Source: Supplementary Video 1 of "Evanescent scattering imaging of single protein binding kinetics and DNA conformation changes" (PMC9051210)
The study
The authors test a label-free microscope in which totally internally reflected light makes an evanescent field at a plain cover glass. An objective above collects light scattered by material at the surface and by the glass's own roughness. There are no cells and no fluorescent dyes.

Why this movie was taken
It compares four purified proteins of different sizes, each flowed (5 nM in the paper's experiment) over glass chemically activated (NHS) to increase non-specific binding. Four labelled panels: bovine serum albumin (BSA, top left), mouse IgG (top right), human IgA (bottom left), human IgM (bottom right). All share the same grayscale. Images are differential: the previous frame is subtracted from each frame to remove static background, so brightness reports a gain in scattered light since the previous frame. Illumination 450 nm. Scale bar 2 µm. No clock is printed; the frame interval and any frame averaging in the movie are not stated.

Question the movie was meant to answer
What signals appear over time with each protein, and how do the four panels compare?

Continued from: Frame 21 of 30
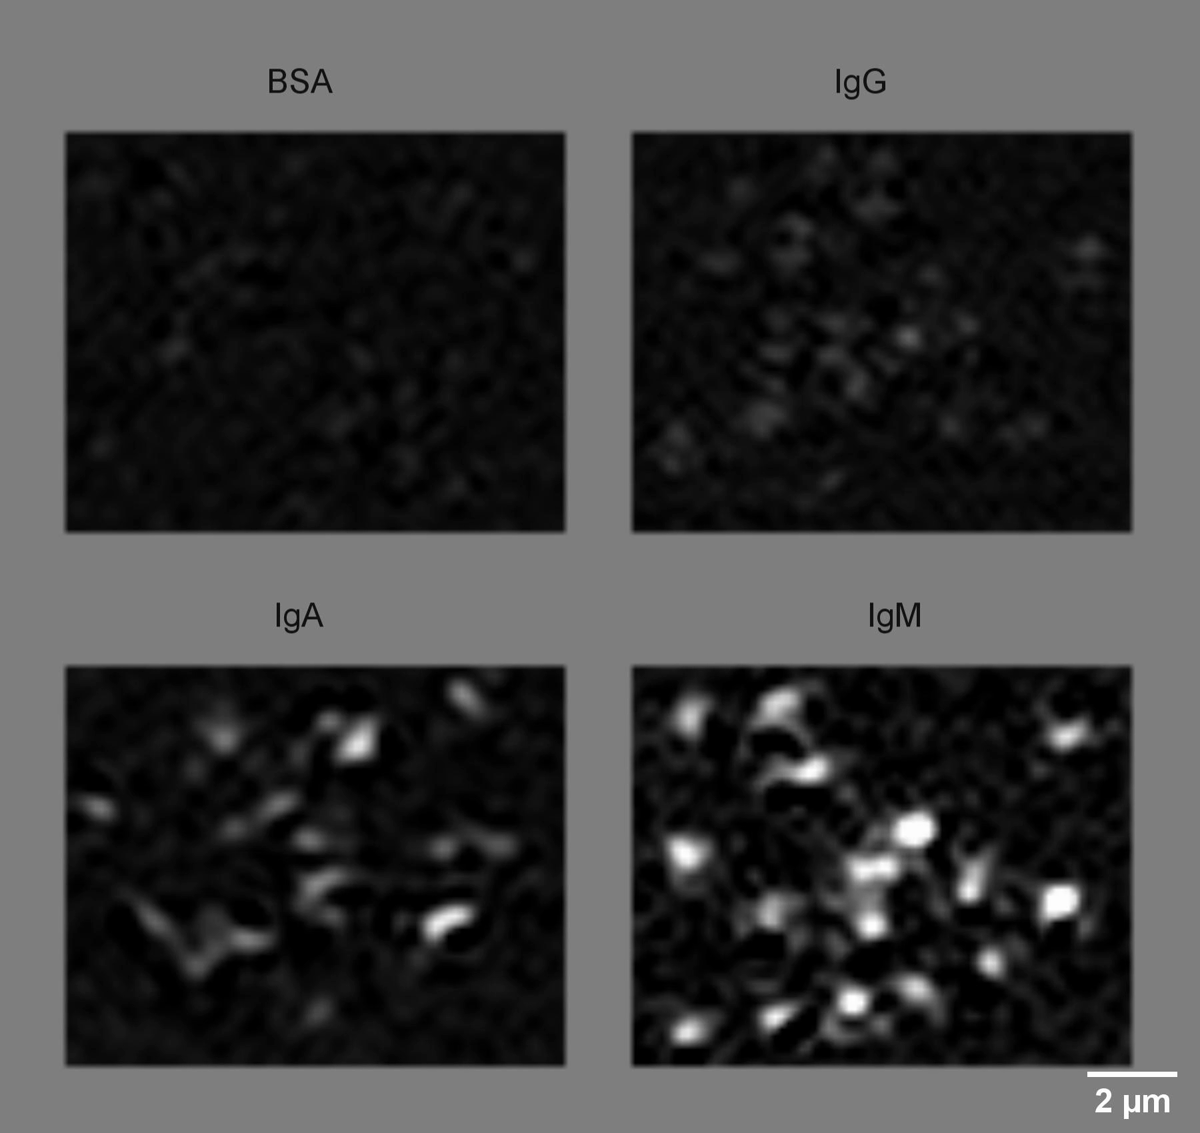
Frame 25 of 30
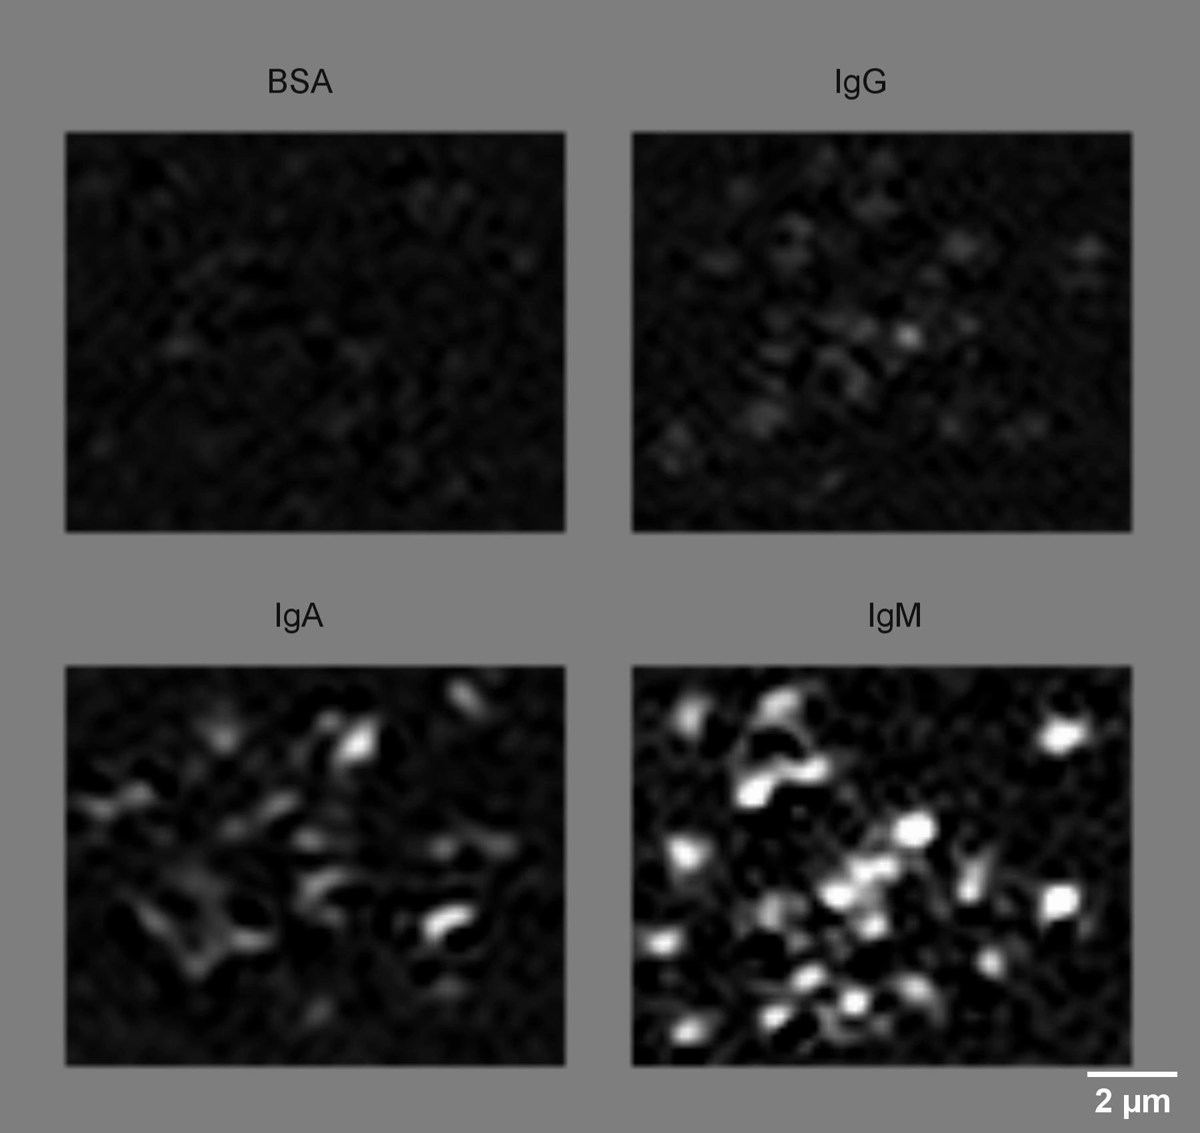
Proteins probably keep landing at random. IgM gains two strong spots in one step, about 4 µm apart and so probably two molecules, then one in the central cluster and one near the edge. Finally an isolated older spot brightens and broadens at once, as expected if another IgM binds within its optical blur. The central arrival also darkens the diffuse signal beside it, so nearby events are not simply additive.

IgA adds a diffuse patch above its branched signal, closing part of a broken ring around glass that was already dark. This is almost purely a gain: the older signal inside dims only slightly, so the ring shape comes from overlap of the new pattern with the old. IgA also gains a faint spot below its brightest one, another among its upper spots, and one beside an older edge spot.

IgG gains over an older patch while signal beside it dims, adds an isolated faint spot that then grows, and brightens for a third time at its strongest site, each time by about one IgG gain, so that site probably reports several arrivals. BSA gains five patches of its usual size, two of them in one step. The average mass ordering holds.

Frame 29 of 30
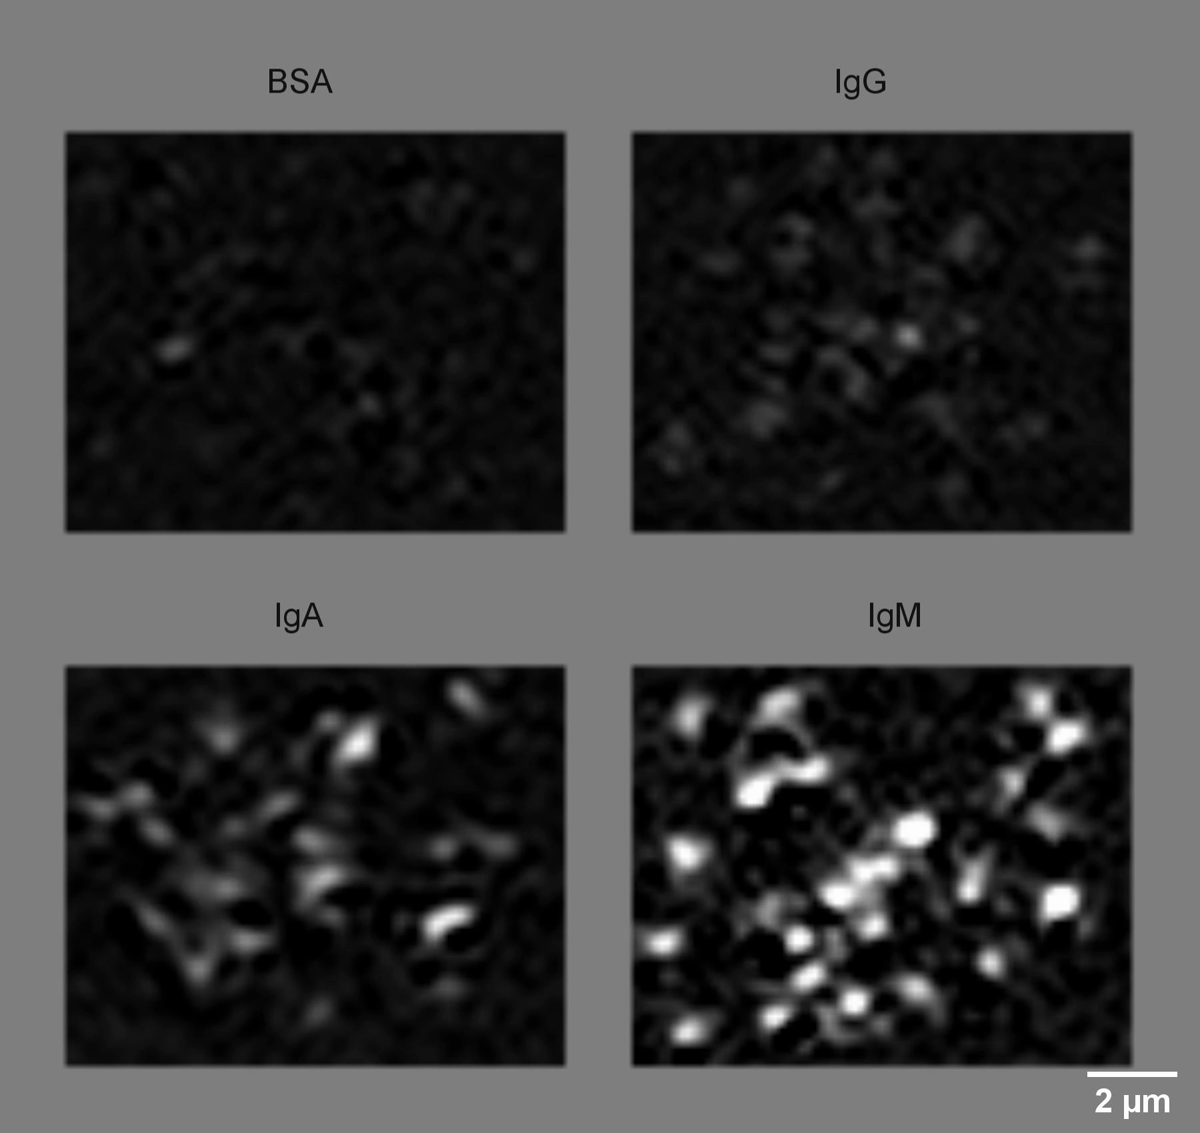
BSA probably keeps landing where it has landed before. Its brightest site gains twice more, and now stands clear of the background. This brightness was built from at least four separate gains within about 0.3 µm, each of ordinary BSA size, so a sum of arrivals explains it better than one dimer or aggregate. The other three BSA gains in this interval also fall on or close to earlier ones. Such repeats could mark reactive spots, or glass whose scatter reinforces a weak protein enough to be noticed, or a flickering glass spot mistaken for arrivals.

IgM adds a diffuse spot, then a compact one near the central cluster, then one beside an older bright spot, and finally a weaker one between that pair and the diffuse spot. Their unequal brightness for one protein probably reflects local glass scatter, or variation in the molecules themselves. The third arrival cuts away the near side of the older spot as it appears, and the last dims the diffuse one, so arrivals also subtract here.

IgA gains a spot beside its edge group, then brightens the lower tip of its branched signal, its central arc and the upper side of its broken ring. IgG adds faint signal, and older patches fade only beside these gains, as overlapping interference would produce. Average gains still rise from BSA to IgM.

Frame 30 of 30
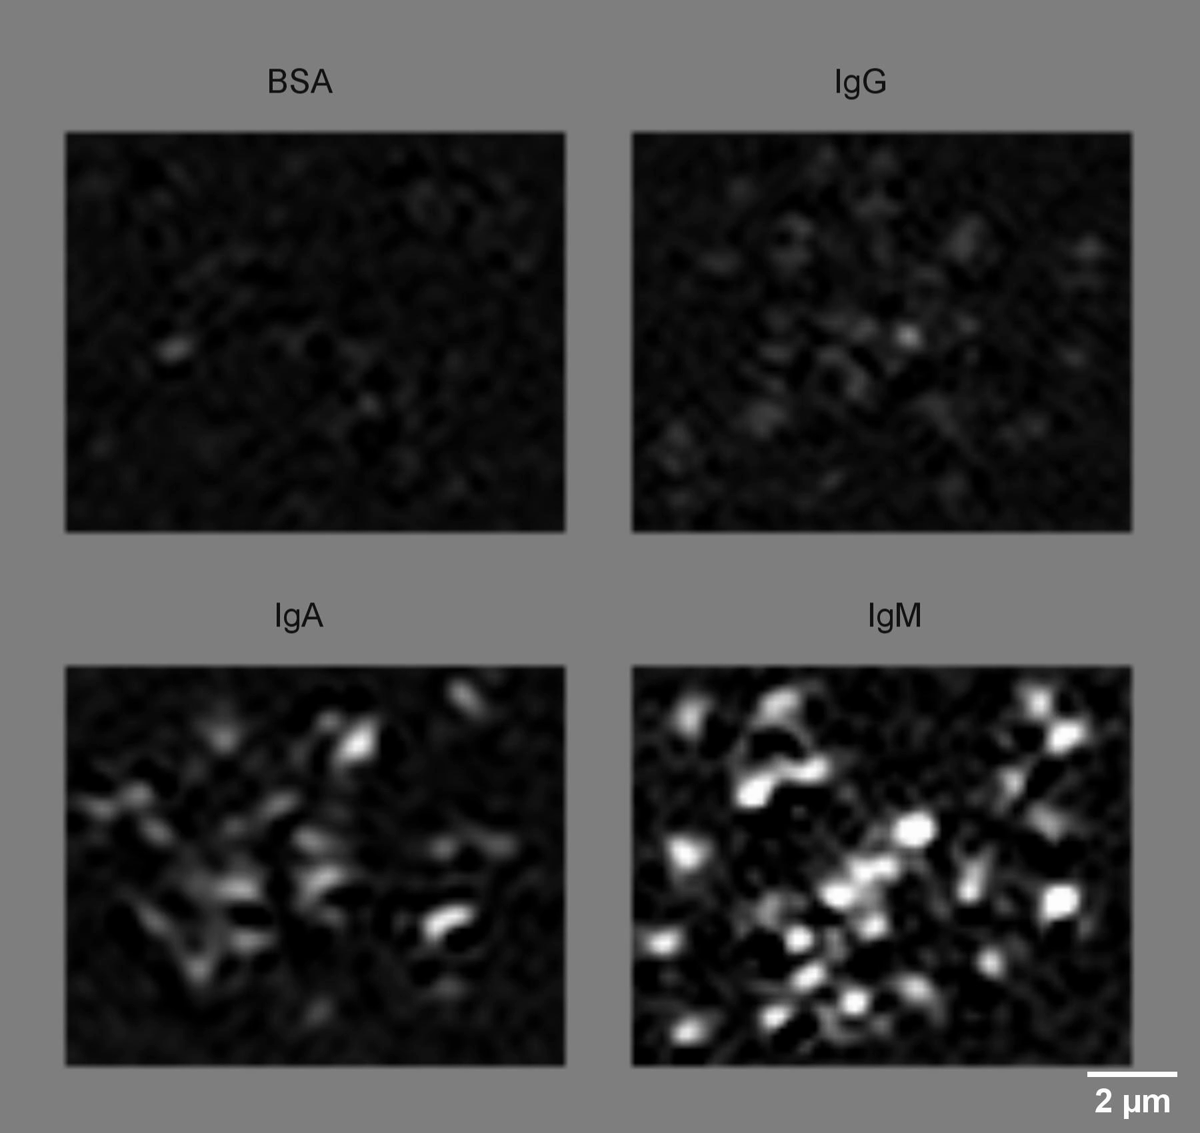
One more IgA probably binds in the most crowded part of its panel: the upper side of the broken ring brightens in one step and spreads sideways, while the dark centre and lower side barely change. A new molecule whose scattered light adds to the older pattern would explain this. Because the gain falls on an existing signal, its size cannot be read as one molecule's mass.

IgG gains a faint, isolated spot near one edge, probably a single landing, and a weaker patch in a corner, probably another. BSA's brightest site holds steady, while a two-lobed gain of ordinary BSA size appears between older patches near one edge and dims parts of them, probably one more arrival with its interference lobes. The IgM image simply repeats the previous one, grain included, whereas every earlier step changed it. It probably ran out of assembled events, so the absence of a new IgM says nothing about whether one landed.

The movie ends with the typical gain rising from BSA through IgG and IgA to IgM, as expected if scattering grows with mass. Built-up spots, which sum several arrivals and their interference lobes, cannot reliably identify a protein.

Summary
Proteins diffuse to the activated glass and probably stick there, by adsorption or by NHS bonding to their amines. The evanescent field makes them scatter only near the surface, and interference with light from the glass roughness should make signal rise roughly with mass. No clock or frame interval is given, so times are frame numbers.

At frame 1, IgM, IgA and IgG each show one main event, in falling brightness, and BSA shows none clearly. From frame 2 every panel, BSA included, gains one or occasionally two local signals per step while everything beyond about 1.2 µm stays frozen. The display therefore accumulates selected arrivals, and it cannot show departures, true noise or lasting attachment. By frame 9 an IgM near one edge has gained signal twice. At frame 15 one IgA arrives as bright as a typical IgM. At frames 10, 13 and 18 older IgA or IgG signals dim as new ones arrive beside them, as overlapping interference patterns would. By frame 29 one BSA site stands clear of background after at least four small gains. At frame 30 the IgM image only repeats.

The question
Each protein gives discrete signals that appear at scattered sites and build up, about 30 to 37 per panel by the end. The typical gain rises in the ratio of about 1 : 1.8 : 4.6 : 12 from BSA through IgG and IgA to IgM. This is close to proportional to mass if IgA is mainly dimeric, and far from mass squared, although display scaling is unknown and saturation lowers the IgM value. Individual gains separate BSA, IgG and IgA almost completely; the clear overlap is between the strongest IgA and the weaker IgM. Built-up spots overlap more, because they sum arrivals. Similar counts and the even pace come from how the movie was assembled, so it cannot compare binding rates or prove one molecule per spot, and the choice of events could sharpen the separation.

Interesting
1. IgA gains are about 2.5 times those of IgG, although an IgA monomer (about 160 kDa) is hardly heavier; a dimer is about 340 kDa (PMC13167803). This probably means polymeric IgA, with the outlier at frame 15 a larger polymer, an aggregate or a molecule on reinforcing glass, since in related imaging roughness makes contrast depend on landing position (PMC10436351). Confidence is moderate for the average and low for the outlier. Size-fractionated monomer and dimer would separate these.

2. BSA returns to the same places: nine pairs of its gains lie within 0.25 µm, where random landing predicts about one. IgM has two such pairs, which chance explains, IgA none, and IgG four, mostly at its strongest site. BSA may be seen preferentially where glass reinforces a weak signal, or a flickering glass spot may be scored as arrivals, or the coating may have reactive patches. The excess is clear; its cause is not. Buffer alone over the same field, then BSA on quenched glass, would separate these.

3. Signals weaken only beside a simultaneous gain, in every panel. Interference is the likely cause, but since the display changes only around arrivals, release could not have appeared. In a companion movie, one IgM adsorbed on antibody-coated glass stays steady for about 12 s, drops to about a third, flickers and then exceeds its first brightness at the same place. A step at an occupied site may therefore sometimes be a bound molecule shifting. Raw unaccumulated images during a buffer rinse would show whether molecules leave.

